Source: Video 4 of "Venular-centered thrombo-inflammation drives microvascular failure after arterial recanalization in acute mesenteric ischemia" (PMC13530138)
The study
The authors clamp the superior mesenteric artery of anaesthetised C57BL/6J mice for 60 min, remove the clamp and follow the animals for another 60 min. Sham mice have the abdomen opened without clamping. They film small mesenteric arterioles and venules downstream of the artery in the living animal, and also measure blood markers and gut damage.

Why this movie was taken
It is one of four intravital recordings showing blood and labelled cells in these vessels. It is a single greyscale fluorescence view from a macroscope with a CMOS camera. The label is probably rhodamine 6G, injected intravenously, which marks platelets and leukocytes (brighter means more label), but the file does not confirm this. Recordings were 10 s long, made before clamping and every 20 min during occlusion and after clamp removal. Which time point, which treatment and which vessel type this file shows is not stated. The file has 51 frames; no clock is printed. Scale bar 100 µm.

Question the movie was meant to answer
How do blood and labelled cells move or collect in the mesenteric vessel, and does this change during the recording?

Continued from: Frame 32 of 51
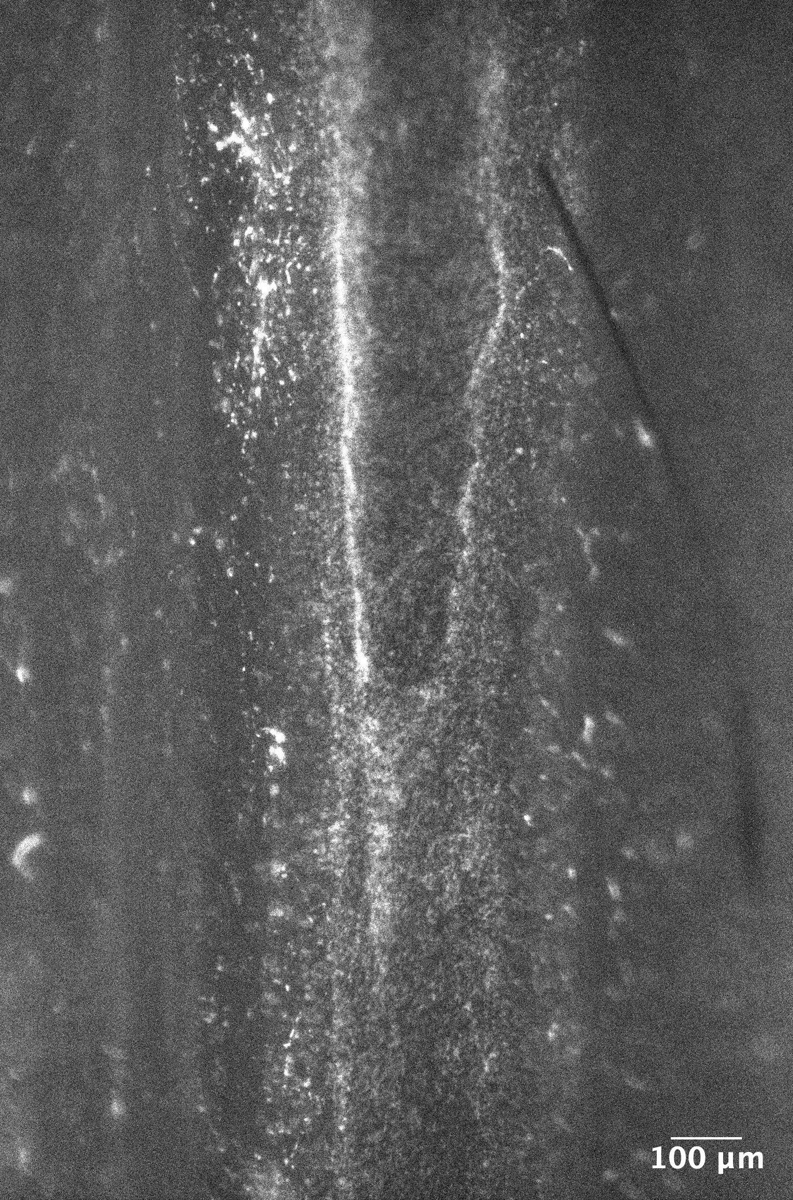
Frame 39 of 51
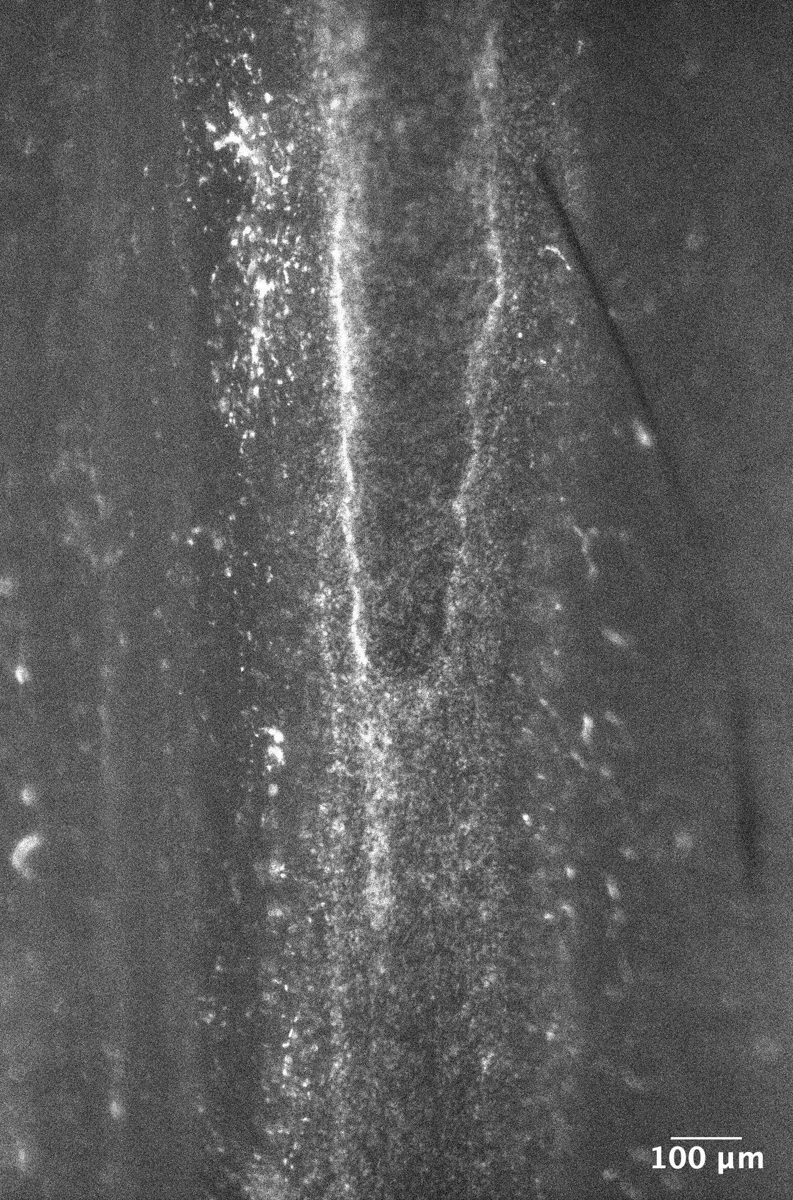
Blood now appears to run faster around the core, and labelled material keeps collecting just upstream of its tip. Over this 1.4 s, grains in the lanes beside the vessel's sides travel at about 100–140 µm/s, against 65–85 µm/s in the previous rest, and those approaching the core at about 60 µm/s, though a different focal depth could contribute. The fainter strand's upper bend slides about 25 µm downstream, while its lower kink shifts only slightly and may mark attached material or a ridge on the core.

The grains soften and both strands broaden mildly at frames 33 and 34, then sharpen again. This is where the next breath was expected, but it is weaker than the earlier ones, perhaps because sampling missed its peak.

The core's rounded tip withdraws downstream by about 10 µm, and its interior grains do not move with it. The stream is therefore probably eroding the upstream end or covering it with labelled cells, rather than pushing the whole mass. Beyond it, a granular stripe roughly 300 µm long persists, and its end nearest the tip grows brighter. The clusters beside the vessel neither recruit nor lose cells visibly.

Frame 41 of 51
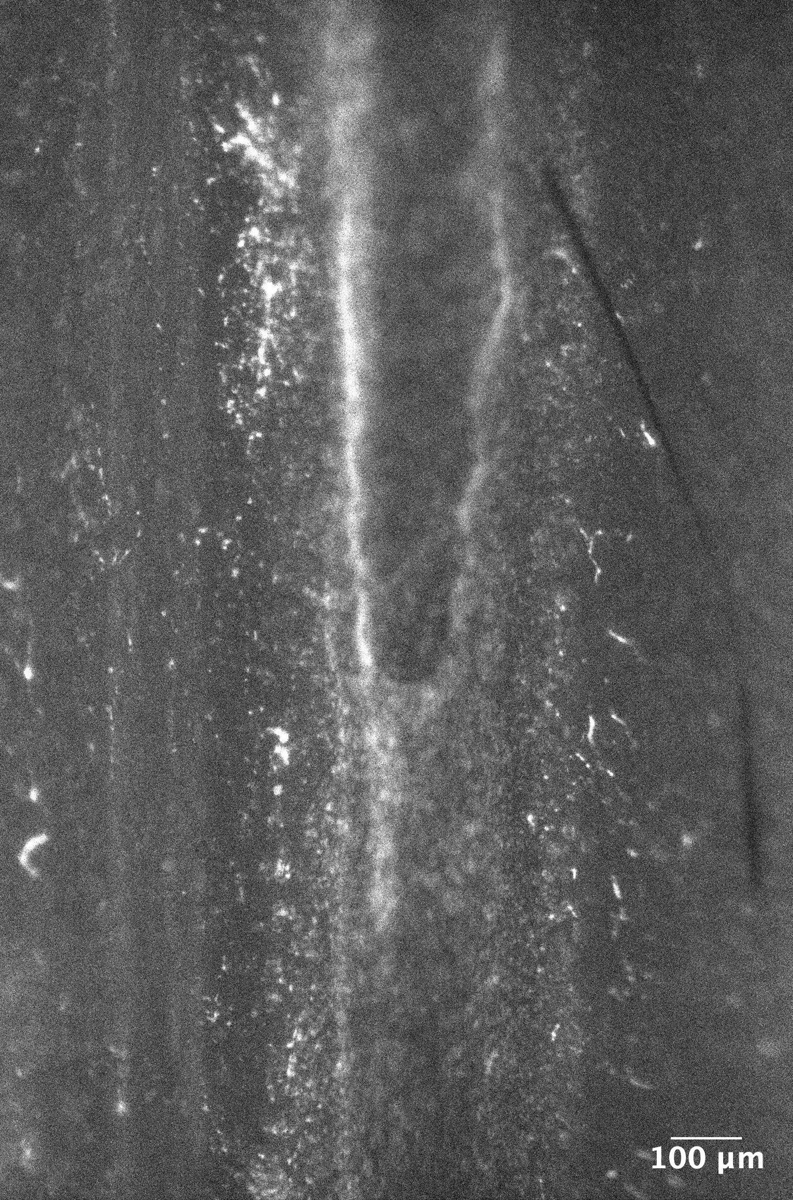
The mesentery has probably taken another breath on schedule, and the labelled blood keeps its pattern through it. Frame 40 barely differs from 39, then within one frame the central grains dissolve into haze, the cells flanking the vessel sharpen, and strands and neighbouring cells shift sideways together by up to about 10 µm. Eight frames after the weak excursion near frame 33, this supports my guess that sampling missed that peak. The outermost sharpened cells again fit a curved wall or surrounding tissue.

With the grains blurred, the strands join more clearly through a curved band, so the dim core ends upstream as a rounded tip. Compared with the first second, the front is smoother and lies roughly 40 µm farther downstream, so it has been receding slowly while blood moved past it. A front carried along freely would have travelled hundreds of micrometres in these 8 s. The core is therefore held in place, as a clot or packed red cells would be, and only its exposed end is being eroded or covered. No sudden detachment is visible in this interval.

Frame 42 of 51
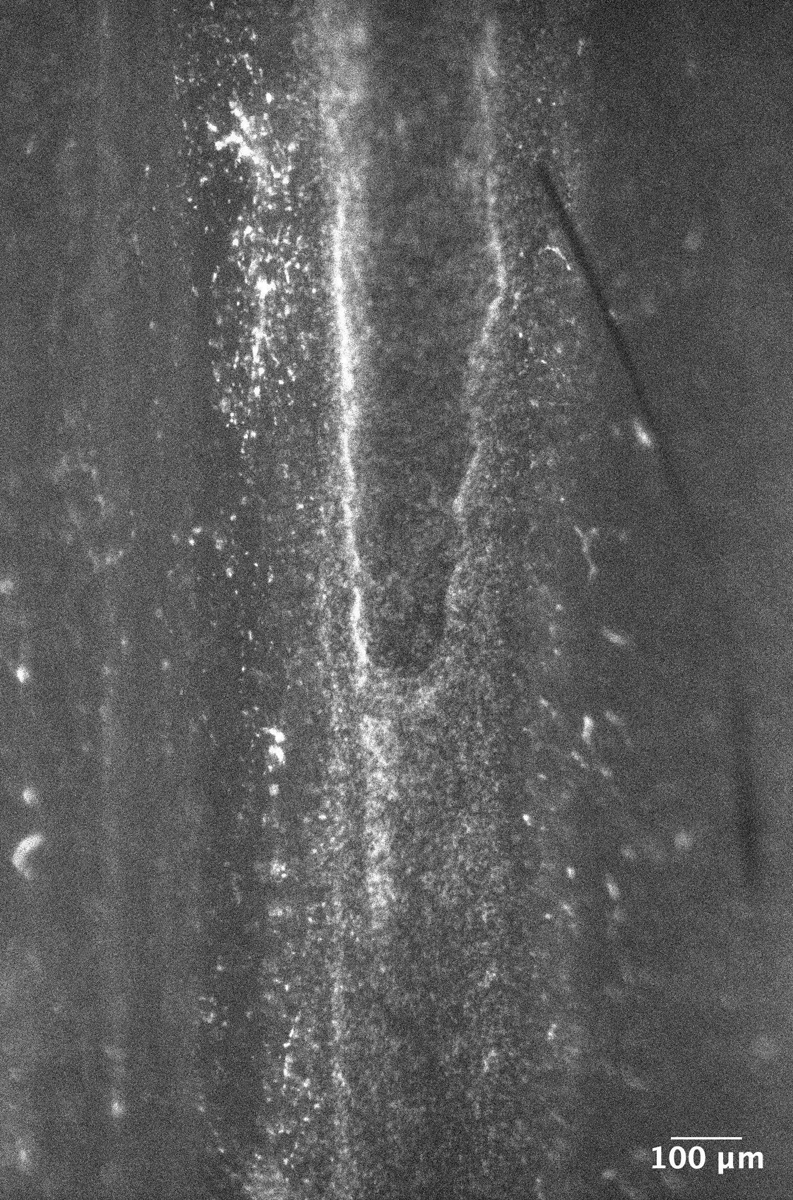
The mesentery has probably relaxed from its breath within about 0.2 s, and the labelled blood comes through it unchanged in layout. The luminal grains return as the flanking elongated cells blur, and both strands, the tip of the dim core and the neighbouring cell clusters move back together by roughly 8 µm, so none of this is transport along the vessel.

The band closing the core survives the refocusing and now appears granular, so it is probably made of many small labelled bodies, such as platelets or leukocytes, gathered at the upstream face of the core. This is where an oncoming stream would be slowed and divided. The stripe beyond the stronger strand's blunt end also stops at nearly the same place as before the refocusing. Because grains had been travelling through it, this fixed outer end probably marks cells held or delayed there rather than the end of the flow. The fainter strand keeps both main bends, and the clusters beside the vessel show no clear recruitment or loss.

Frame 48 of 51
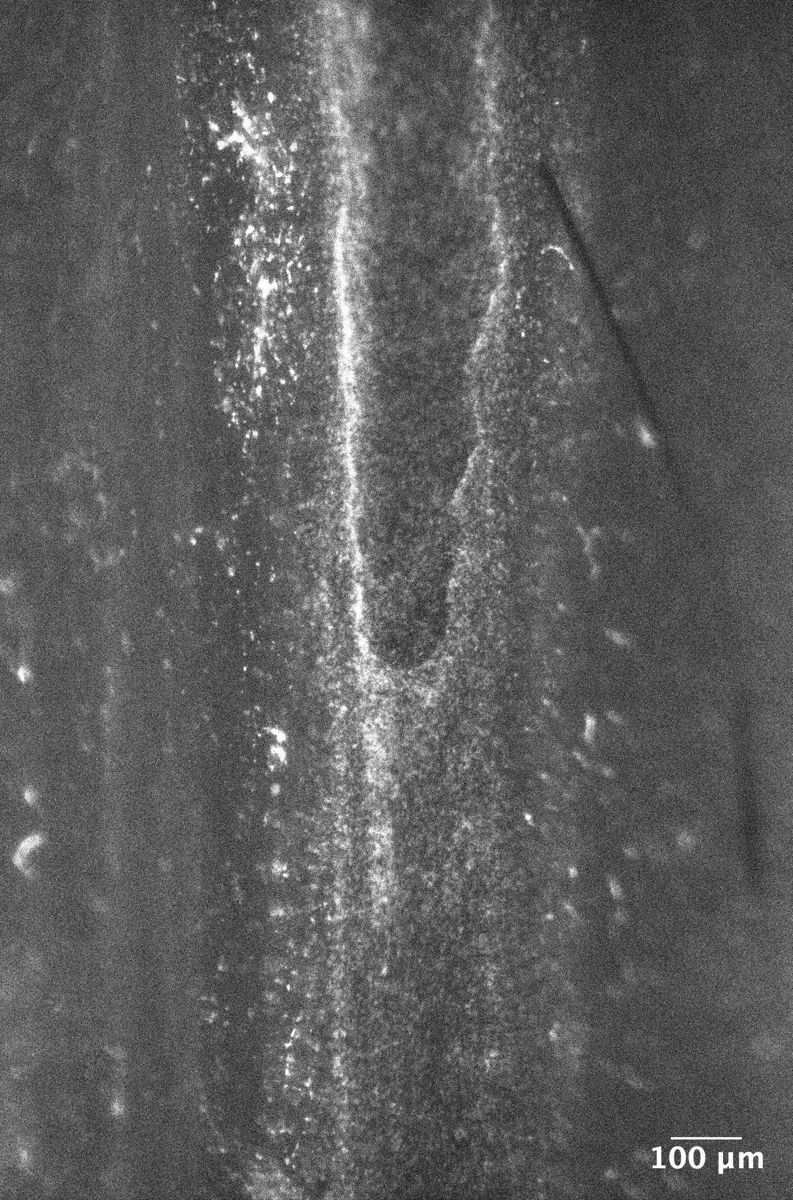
The mesentery rests between breaths, and labelled blood flows steadily around the held core. The granular stripe changes its grain pattern from frame to frame because some grains travel through it while brighter ones stay put, so its outline and lower end persist. The bright paired cells just outside keep their shapes throughout, so focus change alone is an unlikely cause. Grains approach the core at about 45–60 µm/s, slide along both strands at roughly 15–45 µm/s, and pass nearer the vessel's sides at about 80–150 µm/s. Flow is thus slowest against the core, as expected beside a stationary surface.

The gap between strand and stripe has filled, so labelled material now runs continuously from the stripe onto the core's side. Label has gathered in this zone while it thinned slightly beyond the stripe's outer end, which points to redistribution by the stream rather than a growing field-wide deposit. The dim core's rounded tip recedes by a further 10–15 µm in this 1.2 s, while the core's interior grains stay fixed. Erosion of the tip, or labelled cells covering it, could explain this. The clusters outside neither gain nor lose cells visibly.

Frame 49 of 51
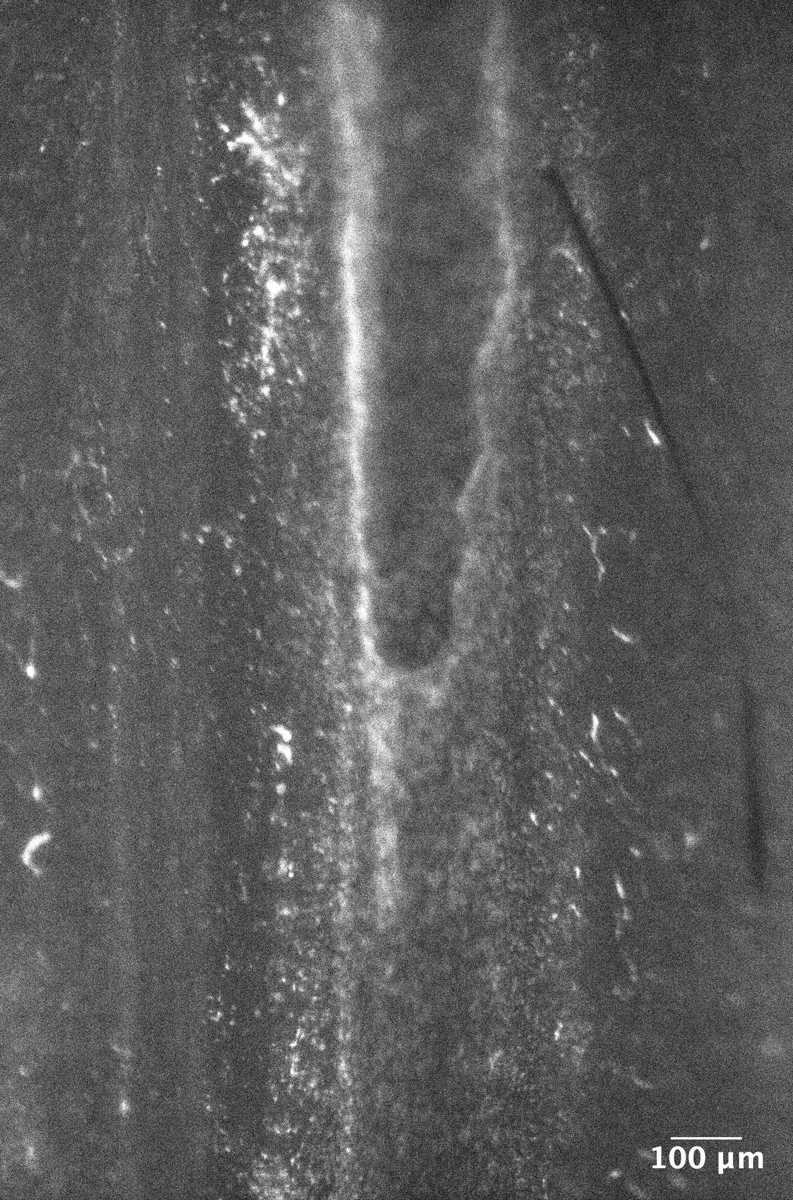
The mesentery has probably taken another breath exactly when the eight-frame rhythm predicted, and the labelled blood keeps its two-strand arrangement through it. Within one frame, the luminal grains dissolve into haze, the elongated cells beside the vessel sharpen, and strands and neighbouring cells shift sideways together by roughly 10 µm, so this is tissue motion rather than flow. A field of small labelled bodies outside the fainter strand also comes into view. The outermost occupy the same places as in earlier breaths and are probably wall or tissue cells, while those nearer the strand belong to blood passing at another depth.

While single grains vanish, both strands and the band closing the core survive as smooth ridges, supporting label-rich layers with some depth over the core's surface. The fainter strand keeps its upper bend and lower kink, and the core's rounded tip does not visibly move beyond the shared shift in this one step. A held mass with blood dividing around it still fits best. The bright cluster beside the vessel shows no clear recruitment or loss.

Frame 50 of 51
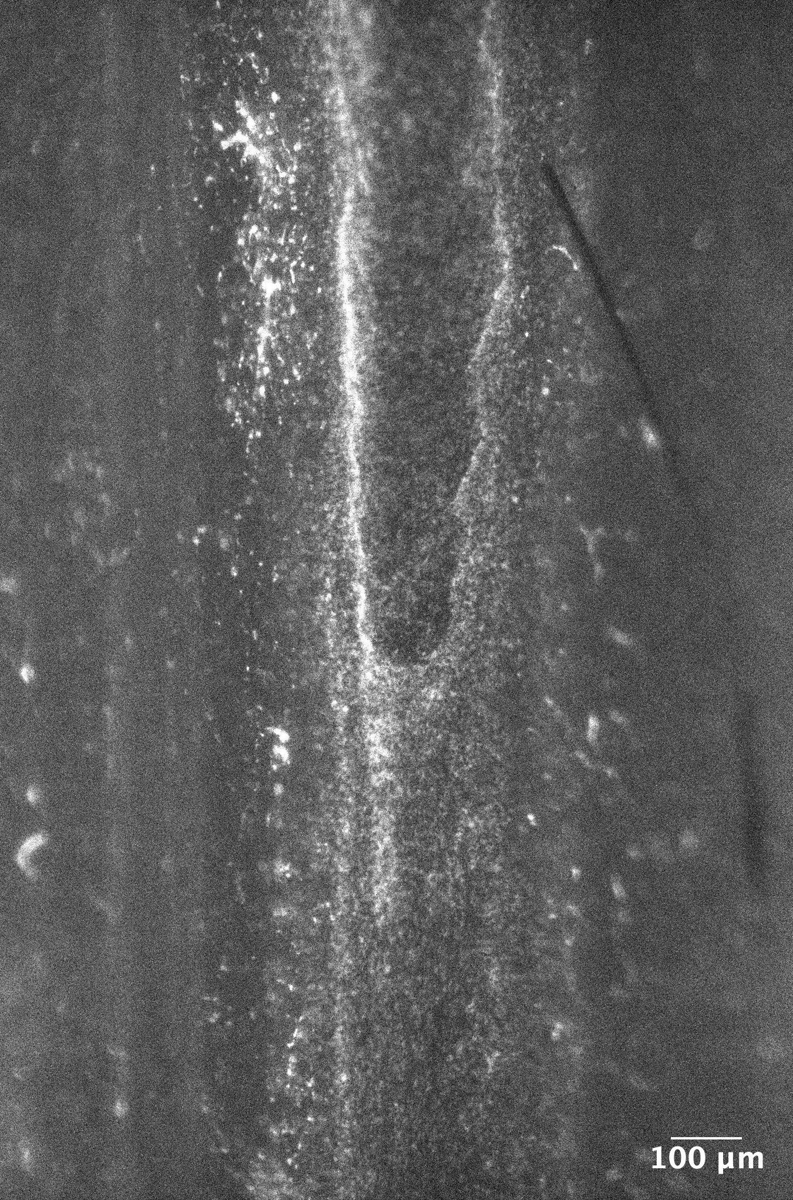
The mesentery has probably relaxed from its last breath, again within about 0.2 s, and the labelled blood emerges in the same arrangement. Luminal grains return while the elongated cells outside blur, and strands, core tip and neighbouring clusters move back together by several micrometres, which is tissue motion rather than transport along the vessel.

Sparse grains also show within the dim core. They have kept the same places in every steady period, so they are probably labelled cells trapped in a stationary mass rather than passing in a thinner stream. Similar texture disappears where the tip has receded, which makes cells lying above or below the vessel a less likely source. This suits a clot or packed red cells with few labelled cells inside and many along its surface.

The fainter strand keeps its upper bend and lower kink. The core's tip, although unchanged in this step apart from the shared shift, lies clearly farther downstream than in the opening second. Flow cannot be measured across the refocusing itself, and the clusters beside the vessel show neither accumulation nor clearance.

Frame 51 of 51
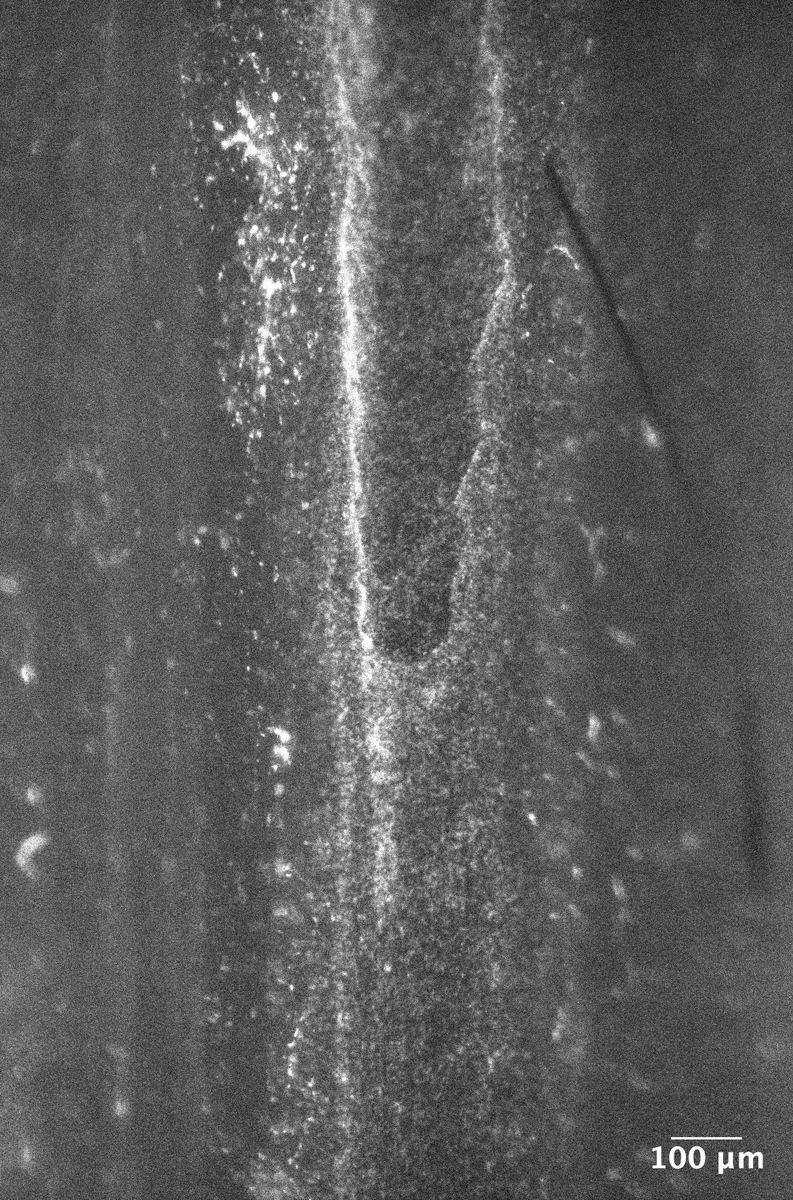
The mesentery has settled between breaths, and labelled blood still streams past the core as the recording ends. The paired bright cells beside the vessel keep their shape and place, while grains upstream of the core advance by about 10 µm within 0.2 s and those along both strands by somewhat less; grains inside the core do not move. A compact labelled body looks brighter just past the stronger strand's end, but one frame cannot show a cell arriving.

Over 10 s, the broad layout survives, but it is not a frozen pattern. The core's upstream tip has receded by roughly 40–60 µm, the fainter strand's upper bend has slid about 100 µm downstream, and label has gathered just upstream of the tip without a rise in label across the lumen as a whole. A stationary label-poor mass, probably clot or packed red cells, seems to be partly obstructing a slow stream that divides around it. Direction and approximate speed are now clear, but vessel type, treatment and ischemic stage are not, so the obstruction cannot be attributed to clamping or reperfusion.

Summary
A slow stream of labelled blood divides around a label-poor mass that stays still in a mesenteric vessel. The label, probably rhodamine 6G in platelets and leukocytes, outlines the mass as two strands joined by a granular band around its rounded tip. Grains move in one direction throughout the steady periods: from the open vessel toward the tip, then along both strands. They travel at about 15–45 µm/s against the mass, 30–60 µm/s upstream of it and 65–150 µm/s in lanes nearer the vessel's sides. Grains inside the mass keep their places.

The rounded tip faces upstream and recedes by roughly 40–60 µm in 10 s. The stronger strand's blunt end withdraws by about 40 µm by 4.6 s; the gap this leaves later fills with label.

The tissue swings through focus at about 0, 1.6, 3.2, 4.8, 8.0 and 9.6 s, with a weaker swing near 6.4 s, probably with breathing.

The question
Labelled cells both move and collect. They flow past the mass in every steady period, and the flow probably quickens after about 6 s. Label gathers just upstream of the tip, where the signal above background nearly doubles, while it thins slightly farther upstream late in the recording. The lumen as a whole gains no label, so this is mainly redistribution. Bright clusters outside the stream do not change.

The mass is held but its exposed end is not stable: it is eroded, or covered by arriving cells. In a companion recording with a similar rounded, label-poor core, the grains stay in place, which suits halted blood; in two others, sparse labelled cells pass through dark, open lumens. Their treatments and time points are unknown to me, so ischemia and reperfusion cannot be assigned.

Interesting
The core is probably red-cell-rich clot or packed red cells. In stroke thrombi, red-cell-rich regions are bordered by platelets and leukocytes (PMC8384252), which would resemble the strands here. I am confident that the core is stationary, less so of its composition. Separate red-cell, platelet and fibrin labels would decide.

The fainter strand's upper bend slides about 100 µm downstream, while its lower kink moves much less. Labelled cells are probably dragged over an uneven surface. Tracking single platelets with faster imaging would test this.

The tissue swings recur about every eight frames, or 38 per minute. I am confident in the sampled rhythm but not its source: at five frames per second, a heartbeat near 260 or 340 per minute could alias to this rate. Simultaneous ECG and respiration traces would decide.

